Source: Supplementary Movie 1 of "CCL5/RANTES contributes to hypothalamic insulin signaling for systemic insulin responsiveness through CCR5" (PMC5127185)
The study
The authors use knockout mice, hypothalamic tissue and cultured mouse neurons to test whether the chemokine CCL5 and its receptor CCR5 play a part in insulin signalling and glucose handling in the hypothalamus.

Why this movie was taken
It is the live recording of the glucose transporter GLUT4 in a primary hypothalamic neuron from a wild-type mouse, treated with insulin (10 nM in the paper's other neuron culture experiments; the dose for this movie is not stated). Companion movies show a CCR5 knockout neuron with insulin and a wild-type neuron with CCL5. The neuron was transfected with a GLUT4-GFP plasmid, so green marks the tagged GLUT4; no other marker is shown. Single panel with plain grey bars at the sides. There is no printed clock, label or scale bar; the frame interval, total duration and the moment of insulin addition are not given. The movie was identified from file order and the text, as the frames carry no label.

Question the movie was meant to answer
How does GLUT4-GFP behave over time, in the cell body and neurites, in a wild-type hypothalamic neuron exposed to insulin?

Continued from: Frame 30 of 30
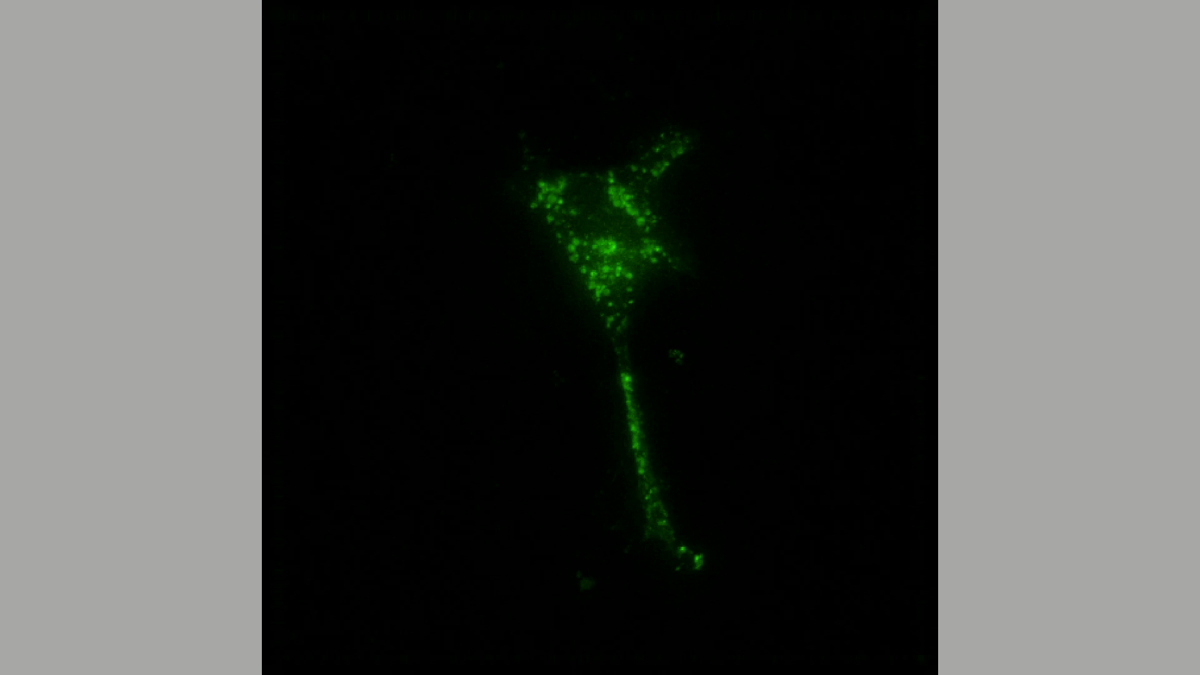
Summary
In muscle and fat, insulin acts through PI3K and Akt to release GLUT4 vesicles to the surface; some neurons appear to use a similar route. This neuron begins with GLUT4-GFP in dense internal stores in the cell body, neurite base and outer neurite (frame 1). By frame 5 the stores resolve into separate compartments, but the first frames are saturated and the whole cell dims by about 60% over the movie. A speck outside the cell dims about as much, so bleaching or imaging loss explains most of the dimming. From frames 4 to 26, small carriers in the thin neurite pause and run, mostly outward, with one ambiguous meeting or split in frames 12 to 15. One carrier reaches the edge of the outer stores in frame 26 and blends in by frame 30. Throughout, the innermost outer compartment shifts toward the cell body, by about 12% of the neurite's length in all, more than twice as far as the tip. From about frame 16 the neurite base widens into a funnel that fills with puncta. Main stores persist, and no continuous surface rim forms. Intervals are unknown, so no speeds follow.

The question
The movie answers partly. GLUT4-GFP is mobile: compartments reshuffle within cell-body stores, puncta extend into the widening neurite base (frames 16 to 30), and neurite carriers move intermittently, mostly outward. There is no net redistribution along the cell: the cell body keeps about 71% of the signal and the outer neurite 21 to 23%. Net insertion into the plasma membrane is not shown, because no clear rim appears, the diffuse share of cell-body signal does not rise after frame 7, and GFP cannot separate inserted from submembrane transporter; thinly spread surface GLUT4 could be missed. Without insulin timing or an untreated baseline, none of this can be assigned to insulin. One companion movie also shows a punctum moving in a neurite, toward its cell body, so mobile carriers alone are not a signature of this condition. The CCR5 role needs matched recordings of many cells.

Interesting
First, the thin, GLUT4-poor stretch of neurite shortens from both ends between frames 1 and 30, as its base widens and its outer compartments move inward. In frames 16 to 24, small puncta and the innermost outer compartment move inward together while the cell body stays in place. That favours motion of the shaft over independent transport. Candidates are actomyosin contraction, which retracts neurites in other cultured neurons (PMC4179426), or flow of the microtubule array toward the cell body, seen in developing neurites (PMC9635824). I am confident of the change, not the cause. Membrane and photoconverted tubulin markers, with blebbistatin or dynein inhibition, would separate these.

Second, large stores resolve into many small puncta, mostly by frame 15. This could be vesicle budding or compartment fission, but loss of saturation and dimming do the same, so confidence is low. Test with unsaturated, bleach-corrected z-stacks, endosome and Golgi markers, and a vehicle control.

Third, a carrier rests against the innermost outer compartment from frame 26, stays distinct until frame 28, then blends in. Outer neurite stores might receive GLUT4 from the cell body, perhaps for local supply. Confidence is low, since overlap is possible and the shaft's inward motion brings the two together. Photoactivatable GLUT4 in the cell body, imaged fast, would test delivery; surface HA-tagged GLUT4 would show whether it is inserted there.

